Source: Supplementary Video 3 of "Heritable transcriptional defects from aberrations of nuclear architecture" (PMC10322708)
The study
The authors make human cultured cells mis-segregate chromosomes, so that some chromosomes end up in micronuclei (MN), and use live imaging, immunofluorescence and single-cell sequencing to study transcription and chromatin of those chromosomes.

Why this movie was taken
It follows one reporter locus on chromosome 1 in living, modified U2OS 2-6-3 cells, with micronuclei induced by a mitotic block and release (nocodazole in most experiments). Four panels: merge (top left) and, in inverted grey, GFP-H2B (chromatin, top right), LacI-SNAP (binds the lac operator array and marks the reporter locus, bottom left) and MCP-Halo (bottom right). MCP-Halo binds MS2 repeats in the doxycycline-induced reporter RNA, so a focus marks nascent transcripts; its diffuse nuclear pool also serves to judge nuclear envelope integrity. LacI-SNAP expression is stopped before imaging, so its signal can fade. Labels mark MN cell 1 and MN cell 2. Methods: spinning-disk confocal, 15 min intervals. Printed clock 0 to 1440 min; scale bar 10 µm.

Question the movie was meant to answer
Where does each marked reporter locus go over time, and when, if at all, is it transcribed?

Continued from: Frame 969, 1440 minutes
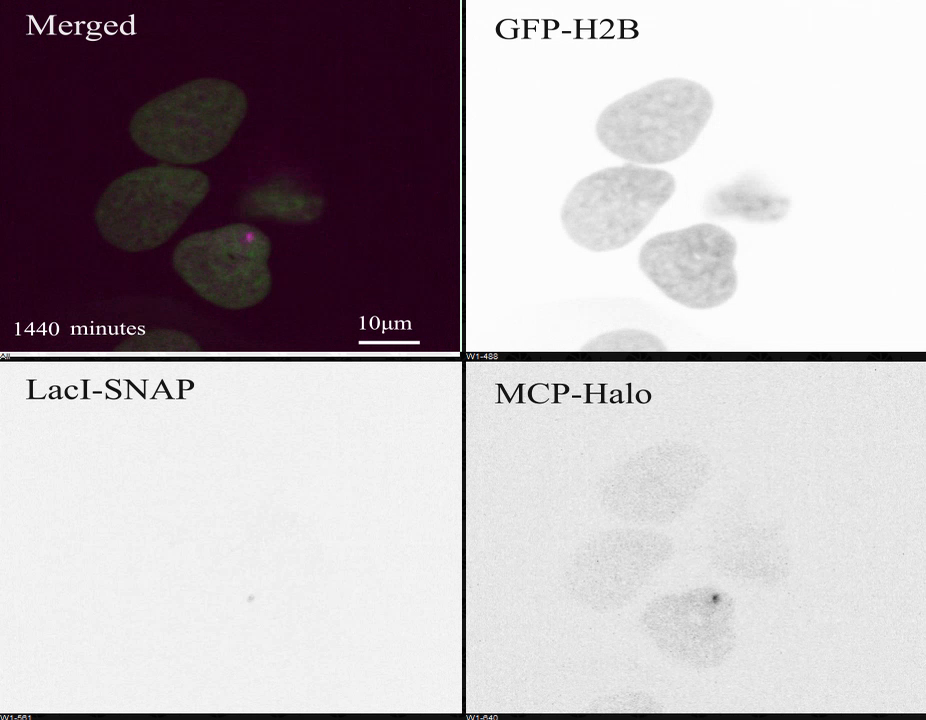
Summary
A doxycycline-induced reporter on chromosome 1 makes RNA that gathers MCP-Halo, while LacI-SNAP marks the DNA. A micronucleus can support transcription only while its envelope admits and retains the necessary proteins. At 0 minutes, two neighbouring interphase cells, probably sisters, have marked micronuclei in contrasting states. The smaller, probably cell 1's, holds a faint MCP patch at its locus, nearly twice the main-nuclear level; this starts to fall at 105 minutes, when rupture is marked, and is gone by 135. The larger, cell 2's, holds MCP six to nine times above main-nuclear level, probably as reporter RNA, until it ruptures at about 585–615 minutes. Neither regains MCP, so neither shows repair or detectable transcription while ruptured. Mitosis then opens the main nuclei and lets the loci return. Cell 1 has condensed chromosomes by 930 minutes and two separated sets by 960; one daughter inherits LacI, which stays without a sustained MCP focus for about three hours, then shows a weak one. Cell 2 breaks down its envelope around 1140 minutes and has daughter nuclei by 1200. One shows strong MCP at LacI immediately, and the site is still active at 1440 minutes.

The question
The movie answers partly. Both marked loci go from micronuclei into one daughter nucleus each. Cell 2's is probably transcribed before rupture (0 to about 585 minutes), is undetectable afterwards, and is active again from 1200 to 1440 minutes, where MCP and LacI coincide. Cell 1's is probably weakly active before rupture and undetectable from 135 minutes. After return it stays without a sustained focus until about 1140, carries a weak focus at two to three times the nuclear level until about 1305, then fades. Its defect is therefore late, weak firing rather than complete silence, and return permits recovery without guaranteeing it. Uncertainties remain: ruptured micronuclei lack sensor, diffuse micronuclear MCP could partly be over-import, capture during mitosis was not resolved, fading LacI hides cell 1's locus late, and only two cells are compared.

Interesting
First, each division leaves LacI visible in only one daughter. The micronuclear chromosome may be unreplicated, or both chromatids may have travelled together; cell 2's pale, smooth micronuclear chromatin in prometaphase also suggests incomplete replication or condensation. In RPE-1 cells, chromatids from micronuclei often fail to replicate, and when reincorporated mostly enter one daughter (25% of divisions against 4% for both; PMC6051344). Confidence is moderate, because label fades and focus shifts. EdU labelling and single-cell sequencing of daughter pairs would test it.

Second, cell 2's returned locus begins with a patchy MCP pool about 4.6 by 3.6 µm in a dense lobe at 1200 minutes, close to its size in the micronucleus before rupture. One 15-minute step later, only a focus of about 1 µm remains. This could be an early burst or RNA trapped in a semi-closed lobe until it merged. The change is clear, its cause uncertain. Single-molecule RNA FISH with lamin imaging would help.

Third, the poorly recovered locus was only weakly active beforehand and stayed ruptured longer, roughly 800 versus 530 minutes, and after return it fired late, weakly and for a few hours at most. Around 1260 minutes it was about half as strong as cell 2's, before the two diverged. Rupture time or prior low activity could determine recovery. This is a guess; timed, induced rupture with and without doxycycline, scoring DNA damage and histone marks, would separate them. In other cells, chromosomes that passed through micronuclei keep abnormal accessibility long after reincorporation (PMC10322720), so an inherited chromatin defect is plausible.

